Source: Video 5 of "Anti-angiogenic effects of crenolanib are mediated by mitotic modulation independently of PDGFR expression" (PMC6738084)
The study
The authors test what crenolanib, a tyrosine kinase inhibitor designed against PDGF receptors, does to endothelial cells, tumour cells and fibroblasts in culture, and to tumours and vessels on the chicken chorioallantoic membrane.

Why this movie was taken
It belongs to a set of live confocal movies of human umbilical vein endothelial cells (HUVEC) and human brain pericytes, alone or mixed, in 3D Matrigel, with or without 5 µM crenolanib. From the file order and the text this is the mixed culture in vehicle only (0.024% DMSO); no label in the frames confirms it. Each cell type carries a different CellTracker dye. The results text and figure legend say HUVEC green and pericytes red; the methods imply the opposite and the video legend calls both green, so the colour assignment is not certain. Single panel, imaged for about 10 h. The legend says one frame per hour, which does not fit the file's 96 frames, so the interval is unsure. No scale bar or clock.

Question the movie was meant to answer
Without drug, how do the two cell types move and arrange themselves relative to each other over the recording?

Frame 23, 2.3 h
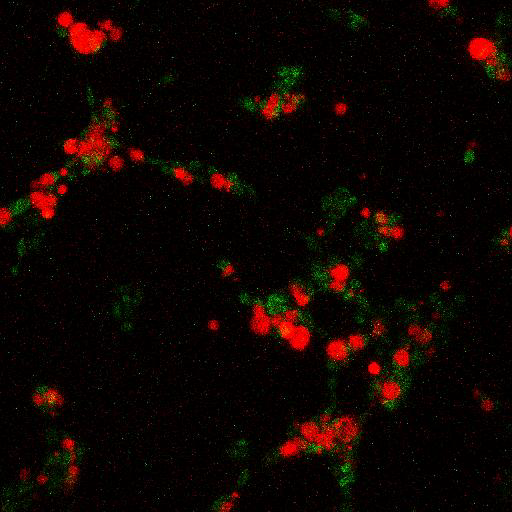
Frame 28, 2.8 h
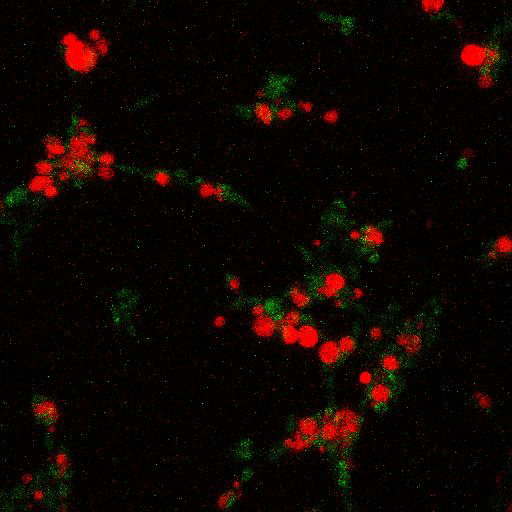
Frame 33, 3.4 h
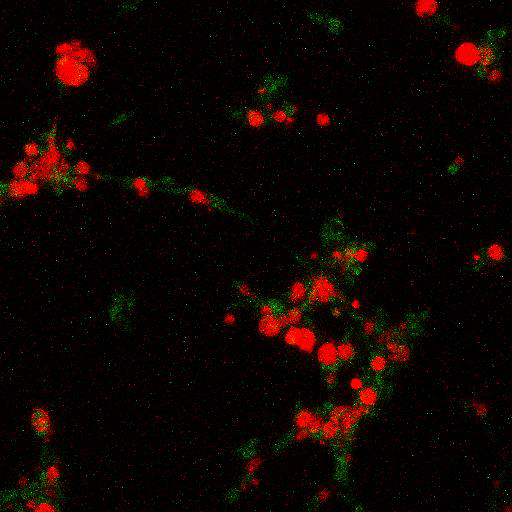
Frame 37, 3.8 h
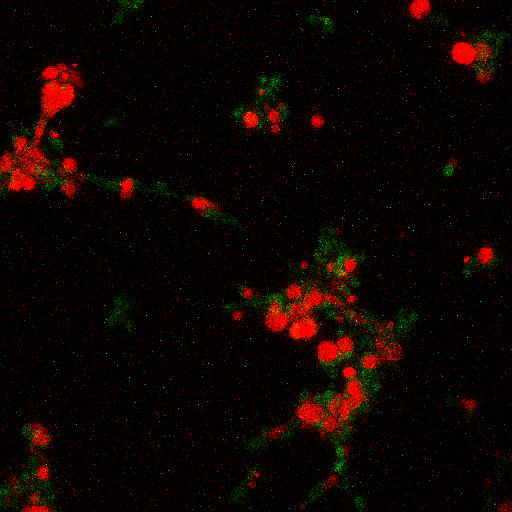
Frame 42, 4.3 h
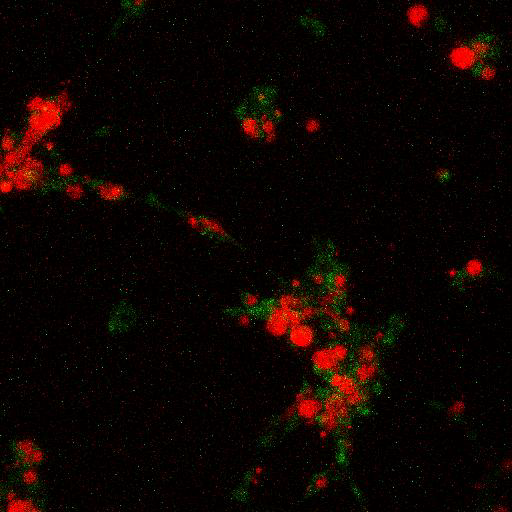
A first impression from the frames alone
A thin pericyte-dyed thread precedes abrupt, one-sided pulling of a whole pericyte mass. Seen: the gap barely changes until about 3.3 h. A thin process then crosses it, the mass becomes pear-shaped along that line, and the mass supplies most of the fast approach as the thread thickens into a trunk. In contrast, two presumed-pericyte bodies at upper right close their gap slowly over several hours with no thread visible. Inference: one or a few pericyte processes may act as contractile tethers that haul an aggregate. The mass could instead flow into the bridge by its own cohesion. Pericytes alone stay mostly round in this set, so the facing HUVEC tips may be what enables the reach.

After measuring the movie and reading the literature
Thin cell bridge seems to haul neighbouring clump
In one event here and one in a sister movie, a thin process linked two cell clusters in a gel and one cluster then moved in and merged, much like a bridge-and-pull behaviour already described for tumour cell clumps, although other bridges in these movies did not pull anything in promptly.

The tests that would show pulling (cutting the bridge, blocking myosin, gel markers) cannot be run on this movie, so the mechanism is untested.

What is seen: a compact red mass sits above a three-armed cell hub. From frame 32 a thin red process rises from the hub; by 34-35 it spans the gap, and by 38 it is a trunk into which the mass, now pear-shaped, is merging. The middle of the gap first carries signal above blank-gel paths at frame 34. The mass moves down at 2.9 px per frame over frames 22-32 and 6.7 over 33-38, while the hub does not move up.

Several measurements go against the first reading. The mass was already approaching in frames 22-27, with no red thread; the gap looked constant because the hub-side tip receded. A green hub process had reached toward the mass just before that and withdrew. Completion of the thread and acceleration fall in the same frame step, so order is not resolved. The proposed no-thread control has green material between its two bodies. Of five red bridges looked at, only two were followed by closing between aggregates; an earlier one in this movie and one in Video 6 were not followed promptly, and one in Video 4 is a single cell.

In favour of a bridge-specific coupling, a nearby green streak that had been approaching the hub slowed while the connected mass sped up (one neighbour). In Video 6, presumed drug-treated, separation stays near 69 px while the thread is present at frames 17-19, then falls to 26 px by frame 39, though gradually and with both bodies moving. I put contractile hauling at about one half; cohesive flow or migration along the neck remains a strong rival.

Whether HUVEC tips enable the reach is undecided. In Video 4, red cells alone, one cell reaches a cluster and moves in, which argues against a strict requirement but may be ordinary migration. Video 3, as sampled, shows none.

The source paper reports association and network length, and the stills of Fig. 1e skip this event. The sequence of process, contact, thickened cable and movement of the smaller aggregate was described for tumour cells in 3D Matrigel (PMC4366230), where non-tumorigenic controls lacked it. What is left as new is two events in presumed normal vascular cells, within hours: a modest new case of a known kind.

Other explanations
(a) Cohesive flow or migration along the new neck, about 0.3. FOR: the thread fattens into a trunk and the mass streams into it; gradual closing in Video 6. AGAINST: acceleration is present while the bridge is still thin (f33-35). Not separable from pulling here.
(b) Gel-mediated traction or general movement toward the hub, thread incidental, about 0.15 for the fast step; plausible for the first slow step, when mass and green streak both approach with no red thread. AGAINST for the fast step: the streak slows as the mass accelerates (one neighbour, centroid track).
(c) HUVEC tips enable the reach: a green hub process comes first, n = 1. In Video 4 one red cell reaches a cluster with no green cells in the movie, which speaks against a strict requirement, n = 1. Undecided for aggregates.
(d) Drift, focus or display artefact, below 0.05: reference objects move far less.

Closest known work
Nearest, PMC4366230 (opened at passages): in 3D Matrigel, tumour aggregates extend filopodia and 'probe' or 'facilitator' cells, which meet, form a cable that thickens and contracts, moving the smaller aggregate to the larger, with centroid displacement. SAME: thin process, contact, thick bridge, one-sided approach. DIFFERS: tumour cells, after about 100 h, over tens of hours; its non-tumorigenic controls formed no probes and did not coalesce. LEFT AS NEW: two events with presumed normal pericytes and HUVEC, within hours, contraction not shown.
PMC6590889 (opened, but the keyword search returned little; abstract): activated fibroblasts physically interact with breast cancer cells and speed coalescence in Matrigel.
Abstract only: PMC5338862 (melanoma coalescence); PMC9617469 (self-condensation by intercellular actin-myosin contraction); PMC9256725 (pericyte nanotubes).

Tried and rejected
Global phase correlation for drift: dominated by the cells. Drift from three objects: jittery (the 11.3 px corrected step at f33 is reference jitter), so raw y steps are the main numbers; two other tracks wandered and were dropped. Green path test: no continuous green line above background in f28-34, but blank paths may have crossed an isolated green cell, so it is weak. Upper-right pair as a no-thread control: rejected. Early-bridge distances in the main movie: components merge and split, so no rate is quoted. Threads were not counted exhaustively in any movie. Searches for pericyte or endothelial hauling gave no direct match in titles and openings.

